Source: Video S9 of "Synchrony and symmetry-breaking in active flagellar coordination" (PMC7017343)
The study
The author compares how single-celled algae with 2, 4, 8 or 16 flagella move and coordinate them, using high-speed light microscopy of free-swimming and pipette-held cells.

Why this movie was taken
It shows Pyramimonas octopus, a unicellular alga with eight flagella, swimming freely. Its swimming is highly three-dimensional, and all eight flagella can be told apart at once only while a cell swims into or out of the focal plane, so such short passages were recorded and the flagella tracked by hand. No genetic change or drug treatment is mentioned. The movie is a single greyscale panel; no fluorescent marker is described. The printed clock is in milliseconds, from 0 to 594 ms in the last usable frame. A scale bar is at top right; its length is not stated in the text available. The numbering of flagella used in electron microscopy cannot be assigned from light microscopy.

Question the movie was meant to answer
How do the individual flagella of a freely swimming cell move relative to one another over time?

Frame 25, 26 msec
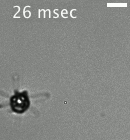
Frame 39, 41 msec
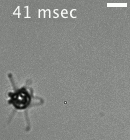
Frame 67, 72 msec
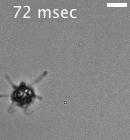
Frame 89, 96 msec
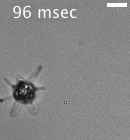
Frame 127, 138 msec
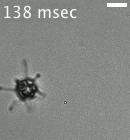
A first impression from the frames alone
A two-cycle rotary wave with no visible slip. Seen: extension passes anticlockwise about a quarter-beat per neighbour, and opposite flagella are nearly in phase, so two phase cycles fit around eight flagella (clearest at 466-504 ms). The order is the same at the start and end of the recording, with a beat near 22 ms. Inference: with eight flagella, one-cycle and four-cycle waves and full synchrony are also possible, so the cell holds one choice among several. Staggered opposite pairs would balance sideways force while spreading thrust. Established elsewhere: basal fibres can couple flagella, but this movie cannot separate them from hydrodynamic coupling.

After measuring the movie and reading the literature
Eight flagella beat in a two-cycle rotating wave
In the one end-on swimming alga filmed here, the eight flagella fire in turn around the cell, each roughly a quarter-beat after its neighbour so that opposite flagella move nearly together, which is the "rotary breaststroke" the source paper already names and plots.

What could not be shown comes first. The reader's title says "no visible slip", but in frames about 230-380 the flagella are defocused. Two readings of the signal each lose or gain one beat, in different flagella, and a simulated slip was caught in only one of three noise settings. Using the paper's own hand tracking in Figure 5c was inconclusive, because I could not show it is this cell.

What is seen, in one cell, is clear. Viewed end-on, the alga throws its flagella out one after another, stepping anticlockwise, with opposite flagella extended together. The body turns the same way at about 1.8 turns per second. Each flagellum beats every 20-24 ms. The spectrum has the pair of angular modes expected when eight flagella carry two phase cycles. In 5 of 5 in-focus windows the two-cycle order is 0.92-0.96 and every other mode at most 0.23. There, 8 of 8 opposite-pair correlations are positive (0.29-0.84) and flagella two places apart average -0.70. Synthetic crowns with other wave numbers are told apart by the same procedure.

The wave is uneven. Lags between neighbours run from 0.14 to 0.41 of a beat even in clear windows. In frames 130-230 one gap widens to about half a beat and 2 of 4 opposite pairs lose their correlation. In the middle, k=2 wins 34 of 40 fits, but order falls below the 99% chance level in frames 200-300. Seven of eight relative phases return by the end; one is shifted by a fifth of a beat. Focus or biology could explain this, and I cannot tell which.

Cause is untested. None of the three other movies opened shows the crown end-on, and nothing here separates basal fibres from flow. Selection among several modes and balanced sideways force are ideas only.

The source paper already reports the result. It names the rotary breaststroke, says phase order travels in the same sense as body rotation, and describes pairs firing 1:5 then 2:6, citing this movie. Figure 5 plots eight phases in this order with about 22 ms beats, and opposite-pair correlations for one cell and eight cells. Its supplement says cells often deviate and lists a phase-slip movie. An earlier paper reported synchronous opposite pairs and a later one repeats the gait's name. The finding is real in the clear stretches, ordinary for the species, and already published; only the quantification for one cell is added.

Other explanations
1) One-cycle wave, four-cycle alternation or full synchrony: <0.01 for the clear stretches, where |Z| for those modes is <=0.23 in 5 of 5 windows. In the defocused middle they win some fits: 4 of 25 windows prefer k=0 or 3, 6 of 40 prefer k=1 or 3.
2) Stroboscopic or body-rotation artefact: 0.01. There are about 21 frames per beat, and the rotation the spectrum needs agrees with body texture measured separately.
3) One or more whole-beat slips hidden in the middle: 0.25. For: contradictory counts, missed simulated slips, a paper supplement listing a 'phase slip' in another recording. Against: seven of eight relative phases return, though a whole-beat slip would also return to the same phase; the faulty flagellum differs between signals.
4) Loosening in frames 130-230 is focus or tilt, not real drift: about 0.5, cannot tell. For: the signal fades as focus changes. Against: the same gap is the widest in 5 of 7 windows while the cell turns; in the first two windows another gap is the widest.

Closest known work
Nearest: PMC7017343 (opened; source). Same species, this movie, same order, sense and opposite-pair synchrony. Left as new: only a mode spectrum and order-over-time for one cell, which is a quantification.
PMC7616082 (opened at matching passages): P. octopus runs need 'synchronous, breaststroke coordination of diametrically opposed flagella pairs'; rotary order not found in those passages.
PMC9683786 (opened at matching passages): P. octopus 'swims forward using a rotary breaststroke', citing the source; no single-flagellum phases in those passages.
PMC8187229 (search abstract only): simulated swimmers with imposed metachronal waves; motion depends on latitudinal wavenumber.
The basal-coupling paper (id tried from memory) was not in the open collection, so not checked.

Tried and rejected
Lab-frame spectrum alone mixes beat and body rotation; solved by fitting the m=-2/+6 pair. Absolute contrast with rotation free chose k=0 or 3 in 4 of 25 windows; limiting rotation removed k=0 but left 6 of 40 non-k=2 fits. Beat counts across the middle contradict each other, so no slip is claimed either way. Simulated slip found in 1 of 3 noise settings. Matching Figure 5c to this cell, in the hope of using its hand tracking for the middle: best near-zero-offset residual 1.5 ms over 0.40-0.50 s and 2.5 ms over 0.30-0.50 s, but other offsets fit as well or better, so inconclusive; the reversed order fits worse (4.2 ms).

